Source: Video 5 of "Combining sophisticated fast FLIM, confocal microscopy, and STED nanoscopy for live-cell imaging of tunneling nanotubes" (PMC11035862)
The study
The authors develop low-light imaging methods, using red/near-infrared dyes and fluorescence lifetime information, to film tunneling nanotubes (TNTs), thin processes that directly connect cells. They use living human pleural mesothelial H28 cancer cells, which form TNTs spontaneously. Two subtypes are distinguished: TNT1, long and thicker, and TNT2, short and thinner.

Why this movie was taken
It is part of testing whether STED super-resolution can follow TNTs over time in living cells; this one concerns TNT2. Untreated cells are stained with Nile Red alone, a lipid dye, shown in grey (brighter means more signal). The view is a single panel: parts of two cell bodies, with TNT2 in the dark gap between them. Images are a single optical plane, taken with a weak 775-nm depletion laser and denoised using lifetime data, at 37°C, one every 20 s for 2 min (7 frames). No scale bar or clock is printed; the pixel size is not given.

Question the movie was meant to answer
What do the TNT2 and the lipid-stained material in them look like, and does anything about them change over two minutes?

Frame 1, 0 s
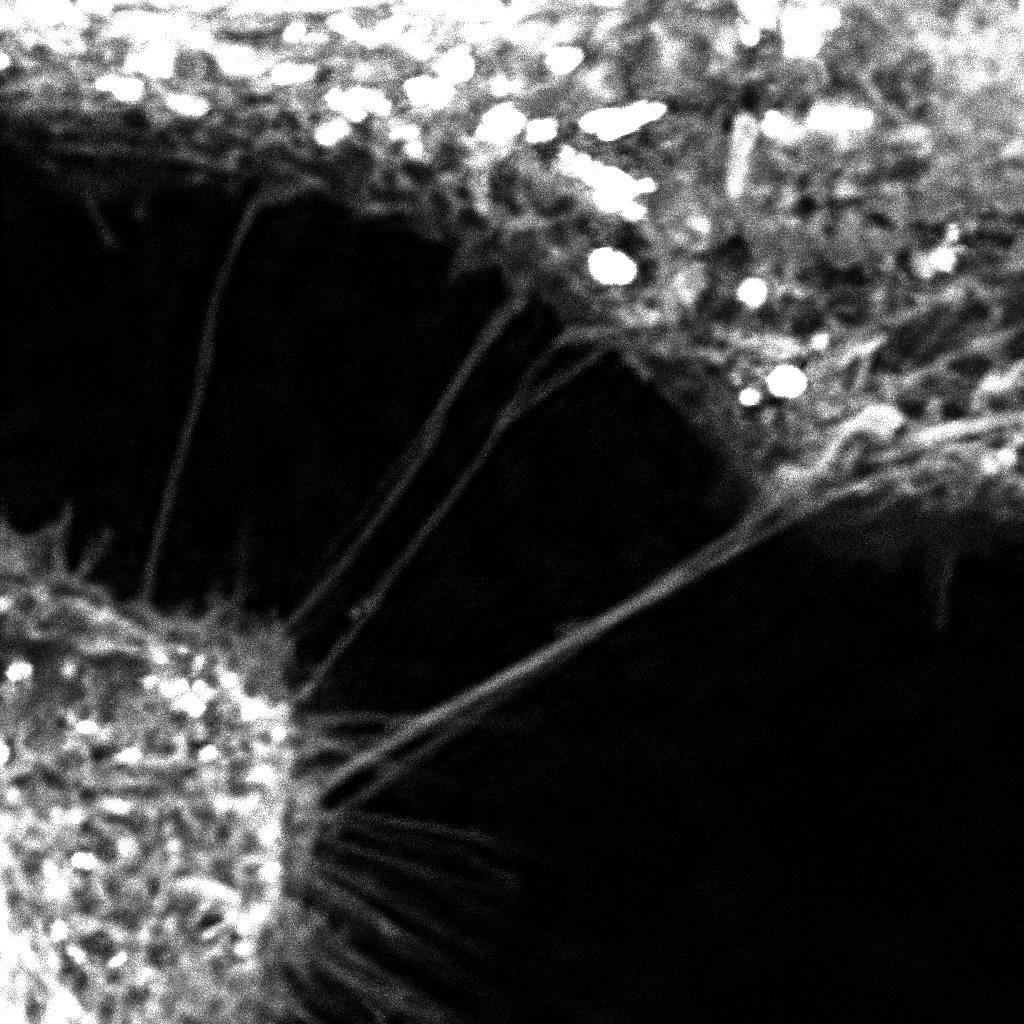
Two H28 mesothelioma cells are joined by several thin membrane processes, the candidate TNT2, crossing the cell-free gap between them. Nile Red partitions into lipid, so the dim lines are mainly the processes' plasma membrane. Inside the cells it stains a reticular membrane network, probably largely ER, and the brightest round bodies are most likely lipid droplets, although the elongated or clustered ones could be other lipid-rich organelles. In earlier work on H28 cells, TNT2 are filopodia-like and contain only actin, whereas TNT1 also contain microtubules and were the type seen carrying organelles [PMC6180646]; lipid staining shows neither the actin nor whether the ends are open.

At the start, the connections are already formed and mostly straight, as expected of processes held under tension between two anchored cells, although the outermost is gently bowed. Three are slender. One splits into two roots at the upper cell, and the middle one widens part-way down, where a second, fainter strand leaves it and runs alongside toward the lower cell. The fourth is thicker, with parallel strands that splay into the upper cell's margin, so it may be a bundle. No large bright body sits in any of them; the small irregularities are a faint swelling beside the forked process near the lower cell and a low bump on the thick one. The lower cell also bears many short, free-ended projections, probably filopodia or retraction fibres. The next two minutes test whether the connections or their lipid content move or remodel.

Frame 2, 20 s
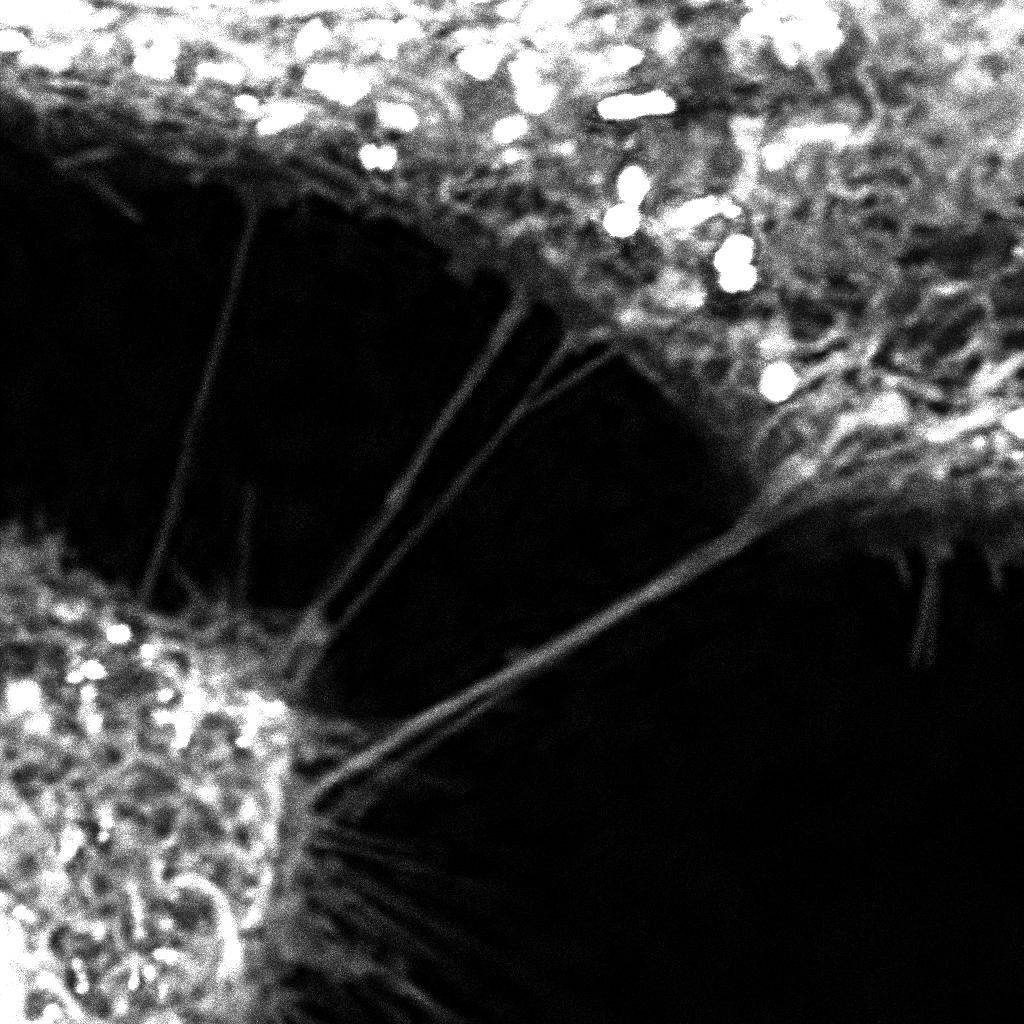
The connections hold, but small features on them have shifted toward the lower cell, and two processes are being rearranged side by side. On the middle process, the widening where its second strand joined has become a compact swelling, about a sixth of the process's length nearer the lower cell, and the second strand is no longer resolved. The bump on the thick connection has also shifted that way, by about a tenth of its length. Actin flow carrying the membrane with it, a retracting strand or moving cargo could each do this, and one interval cannot separate them.

Near the lower cell, the middle and forked processes have moved toward each other. Rooted separately before, they now meet at a brighter node just above the margin, through membrane adhesion, roots sliding along the cortex, or overlap within one optical plane. The faint swelling beside the forked process is no longer distinct and may have joined this node. The outermost process has lost its bow.

The thick connection stays taut, while its strands at the upper cell form a fuller, less divided flare. A free-ended projection on the upper cell now looks longer and doubled. Inside that cell, the lipid-rich bodies have largely rearranged, probably by cytoskeletal transport, but one large droplet near the thick root hardly moves. No large bright body has entered a connection.

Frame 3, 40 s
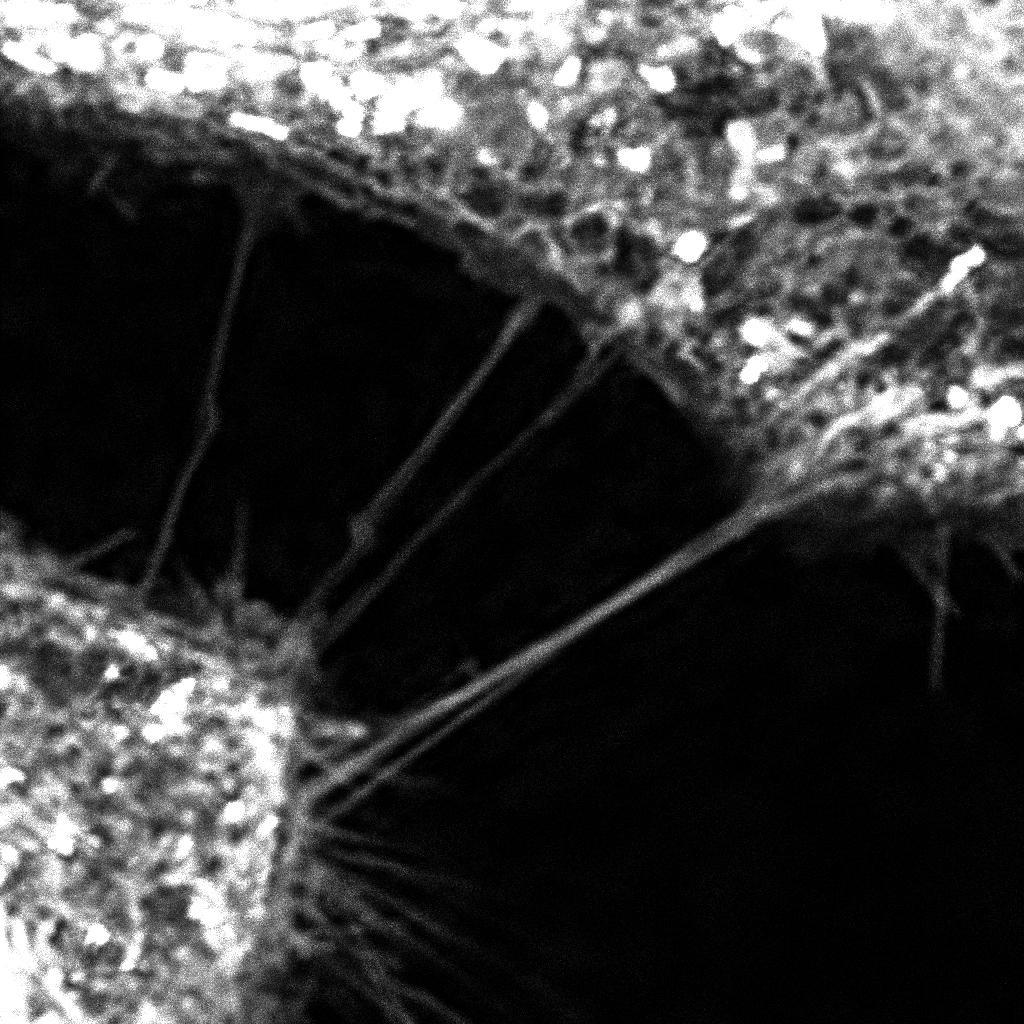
Small swellings keep approaching the lower cell, and two slender connections now bend at them without breaking. The middle process bends at a distinct swelling in its lower third. The swelling was higher on the shaft at 20 s and has moved about another eighth of the process's length toward the lower cell, so it did not come out of the basal node. The outermost process, straight at 20 s, bends midway at a slight thickening. Bends that coincide with swellings suggest a sideways pull or a local buckle there, perhaps where a second strand joins, rather than slack spread along the whole process.

The node now sits against the lower cell's margin, and the two processes are again separate just above it, so their contact did not zip further up the shafts. The forked process does appear to zip at its other end: its branch point has moved closer to the upper cell, leaving only a short, narrow fork. The thick connection stays taut, with a side strand standing out over more of its lower half, supporting a bundle. Its bump, now a small spur beside the shaft, has shifted toward the lower cell again.

That two connections show the same direction over two intervals fits actin flowing toward the lower cell, as in filopodia, though cargo or a retracting strand remains possible. In the upper cell, the previously stationary droplet has moved or left the plane; elongated lipid-rich structures align toward the thick root, but none enters it.

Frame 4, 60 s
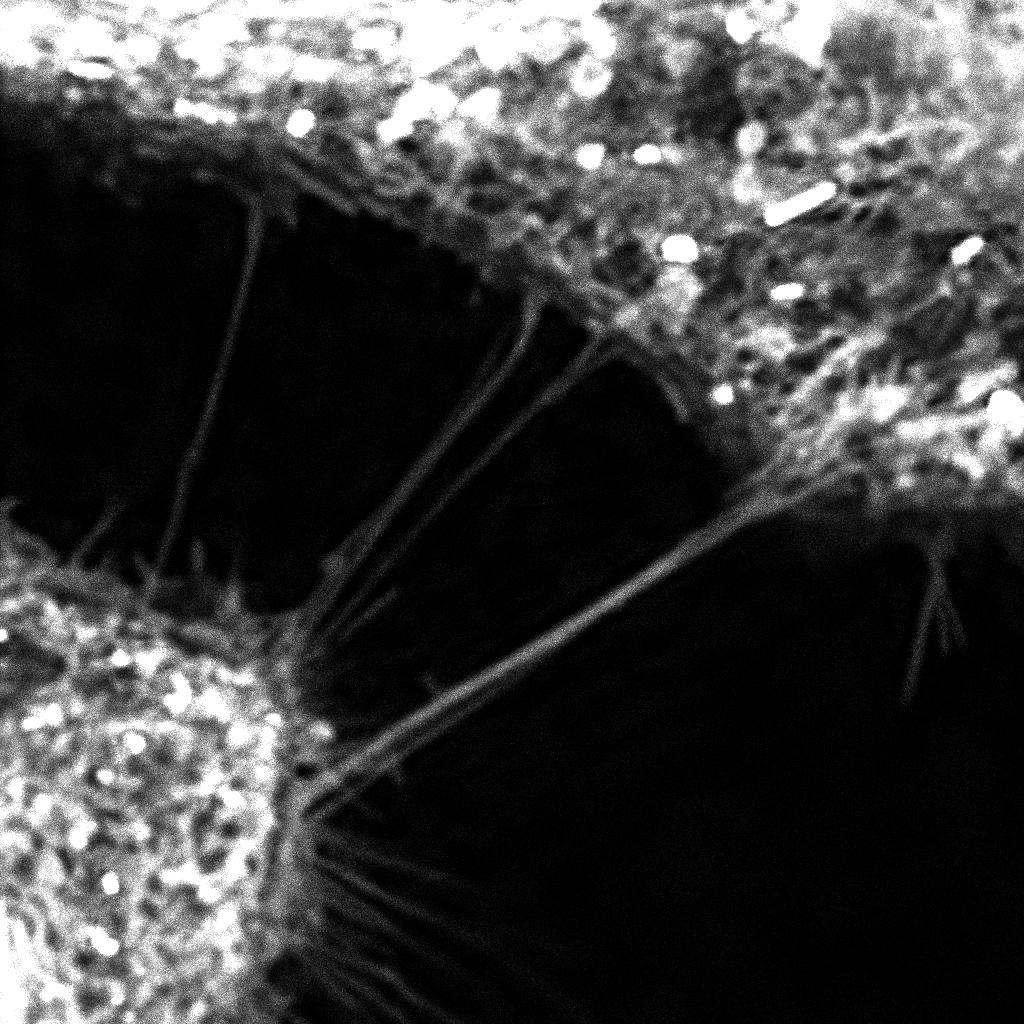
Small features on three connections step toward the lower cell in the same interval, while the sharp bends relax. The middle process's swelling, now a small wedge on the side of the shaft, has moved about another tenth of the process's length, its third step in that direction. The outermost process has nearly straightened; its thickening is fainter but still present, also about a tenth of the length closer to the lower cell. The thick connection's spur has moved again, and it projects beside the shaft. A side projection that travels is easier to explain by surface membrane or a small branch carried on flowing actin than by cargo inside the tube, though the swellings could still be either.

The middle process curves near its upper root, where a second, fainter strand now separates from it, so it is probably more than one process. Near the lower cell it and the forked process draw together, and a short free-ended projection stands beside them. The slack seen at 40 s was therefore local and partly reversible.

The thick connection holds, with its side strand closer to the shaft. A free-ended projection on the upper cell has swung and now splays into prongs. Lipid-rich bodies still reshuffle in the upper cell; the bright rod may be a droplet smeared by movement during scanning. None enters a connection.

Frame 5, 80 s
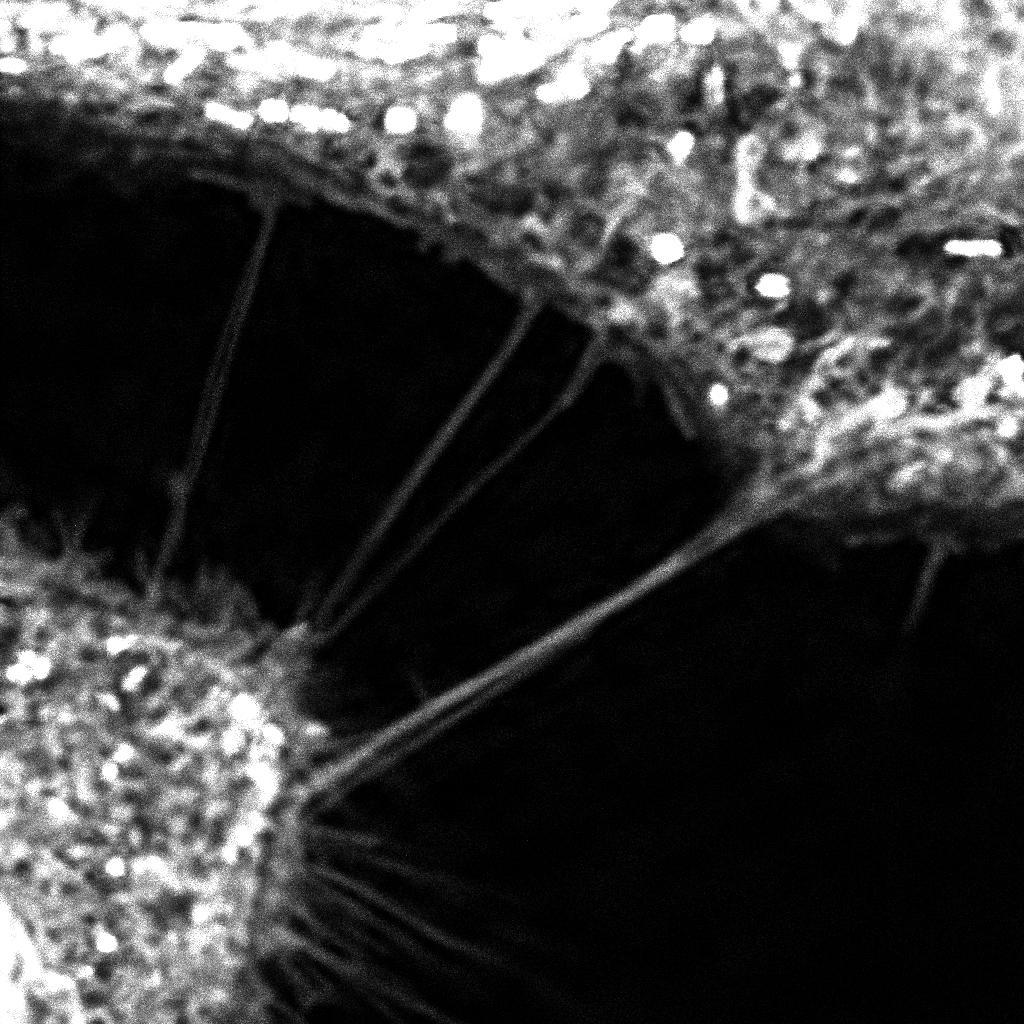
The movement toward the lower cell continues on the outermost and thick connections, while slack shows in a different process, so tension is probably set locally rather than by the two cells shifting as a whole. The outermost process's thickening is now an evident side bulge in its lower third, about a twelfth of the process's length further along. Above it the shaft is resolved as two parallel strands, so this connection too may contain more than one process, and the bulge could mark where one of them ends or joins. The thick connection stays taut; its spur is fainter but longer and finger-like, and has moved only slightly.

The middle process has pulled straight again and its wedge is gone. The wedge had been nearing the lower cell, which now has a small brighter point at the root, so it may have been drawn in there, though it could also have flattened or left the plane.

The forked process kinks near the upper cell, about where its two strands had joined, and its fork is now hard to resolve. The thick connection's upper root draws into a fuller cone. The pronged projection on the upper cell is now a single, shorter process, by retraction or by leaving the plane. Lipid-rich bodies remain concentrated near the lower cell's margin facing the gap, but none visibly enters a connection.

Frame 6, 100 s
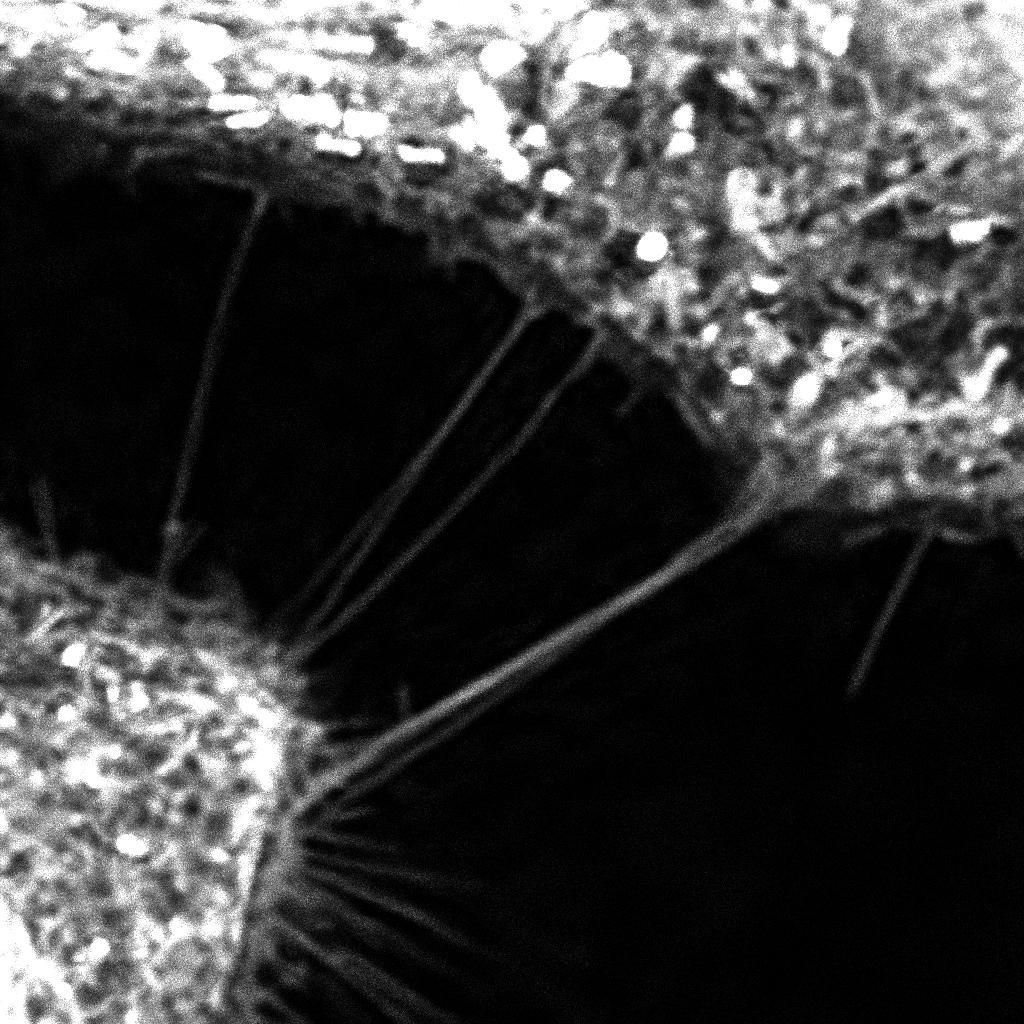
The middle process comes apart into two strands over its lower half, each running separately toward the lower cell. It showed a second strand at 0 and 60 s as well, so it is probably a small bundle held by reversible adhesion rather than one tube. In neuronal cells, most TNTs that look single by light microscopy are bundles of membrane-bounded tubes joined by threads containing N-cadherin [PMC6341166]; whether H28 cells use the same link is not known here. The neighbouring forked process loses its sharp kink and relaxes into a gentle curve, while its upper fork stays unresolved, consistent with zippering there.

On the outermost process, the bulge has moved again, by about a tenth of the process's length, and is now compact and brighter, with a tiny side branch reaching toward the lower cell. Its steps since 40 s are similar in size and all in one direction, which fits steady carriage by flowing actin better than a randomly shifting fold, although moving cargo or a retracting strand tip would look the same.

The thick connection stays continuous, but its upper root turns more steeply into the cell, suggesting its anchorage is shifting. Its spur is distinct again and slightly nearer the lower cell. The upper cell's free projection appears about twice as long, through extension or by tilting into the plane. Droplets shift inside that cell, but none visibly enters a connection.

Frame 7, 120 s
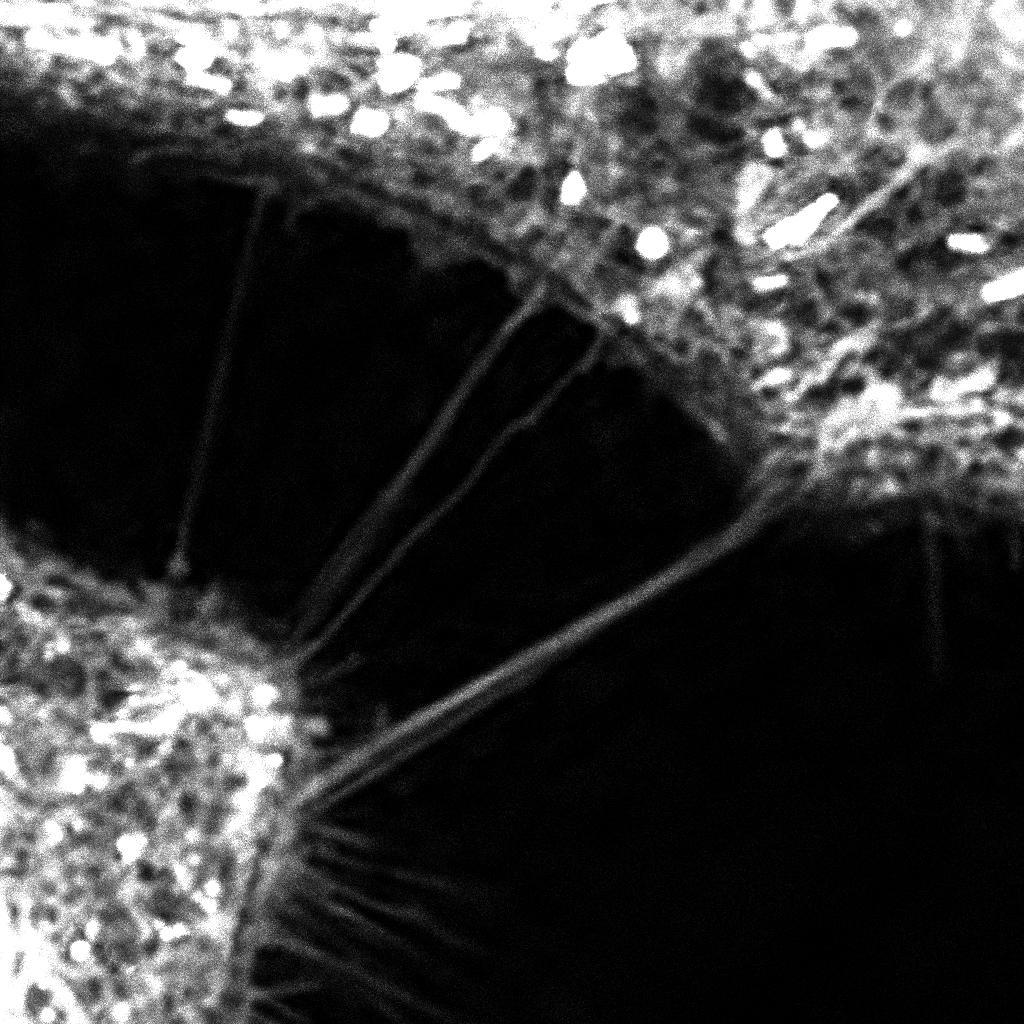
The outermost process's bulge reaches the lower cell's margin, now without its tiny side branch. It has moved that way in every interval since 40 s, covering about two-fifths of the process's length, and the process is straight behind it. This is the movie's clearest directed movement along a connection. It could be membrane or a branch point drawn in by actin flow, a retracting strand tip, or cargo. The shaft above has dimmed by roughly 40% while the middle process has not, so this process is probably tilting out of the plane or has lost a strand.

The middle process's two strands are no longer resolved, but the faint band that replaces them is as wide as their earlier spread. They may have moved sideways during the scan, left the plane or gained membrane between them, so re-closure is not shown. The forked neighbour becomes wavy, so slack still appears in one connection while another is taut. The thick connection stays taut, its spur again slightly nearer the lower cell, but its upper root now parts into two limbs, one leading toward a lipid-rich patch of the internal network. No bright body enters it.

The upper cell's free projection swings and dims, probably leaving the plane. Over two minutes all four connections persist while their strands, roots and tension remodel and small features travel toward the lower cell. Exchange between the cells is neither shown nor excluded.

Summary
Two H28 cells stay joined throughout by four thin, membrane-bounded processes, the candidate TNT2. These are anchored at each cell's margin and probably held taut by pull from both ends. Nile Red shows their membrane, but not their actin core or whether their ends are open.

Small swellings and side projections travel toward the lower cell along three connections. The middle process's swelling does so from 0 to 60 s and is gone by 80 s, the thick connection's spur throughout, and the outermost process's bulge from 40 s until it reaches the margin at 120 s. Meanwhile the forked process zips up toward the upper cell (0 to 40 s), two slender processes bend at their swellings (40 s) and largely straighten, and the forked one kinks (80 s), so slack arises locally and partly reversibly. The middle process shows a second strand at 0 and 60 s and splits clearly at 100 s; at 120 s its strands are a broad, unresolved band. The thick connection stays taut as its upper root reshapes. Free-ended projections change faster, and lipid-rich bodies reshuffle within the cells, but none visibly enters a connection.

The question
The movie answers this partly. It shows clearly that the TNT2 are slender, mostly straight membrane processes, some multi-stranded or forked (0, 80, 100 s), and that they change within two minutes while persisting: they bend and straighten (40, 60, 120 s), zip (0 to 40 s) and separate into strands (100 s). Their lipid signal is mostly faint and continuous, with a few small bulges and no droplet-sized body. The bulges do not wander: every tracked step is toward the lower cell. One lipid dye in one plane every 20 s cannot tell cargo from carried membrane or a retracting strand, or brief losses from focus changes. Absolute widths and speeds cannot be given without a pixel size, and intercellular transfer is not shown.

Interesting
1. Small features move one way, toward the lower cell. The outermost bulge advances by about a tenth of its process's length every 20 s from 40 to 120 s. The thick connection's spur covers about a third of its length in two minutes, most of it in the first, and the middle swelling takes three steps. H28 TNT2 contain actin without microtubules [PMC6180646], and in filopodia retrograde actin flow carries surface-bound particles to the cell body [PMC2518865], so these processes may be mainly filopodia-like extensions of the lower cell. Confidence is high for the direction and low for the cause. Test: faster three-dimensional imaging with labelled actin and each cell's membrane marked differently, then acute actin or myosin inhibition.

2. Strands join and part. The upper fork narrows by 40 s, the outermost process looks double at 80 s, and the middle process splits at 100 s. Reversible adhesion may build bundles, as described for neuronal TNTs [PMC6341166]. Confidence is moderate, since overlap in depth could mimic it. Test: volumetric STED, correlative electron tomography, and adhesion-molecule labelling or blocking.

3. The outermost process's lower root drifts along the cell margin, mainly between 60 and 120 s. Its anchor may slide with the cortex. Confidence is moderate for the drift and low for the mechanism. Test: image cortical actin and adhesion proteins alongside membrane, with and without myosin inhibition.

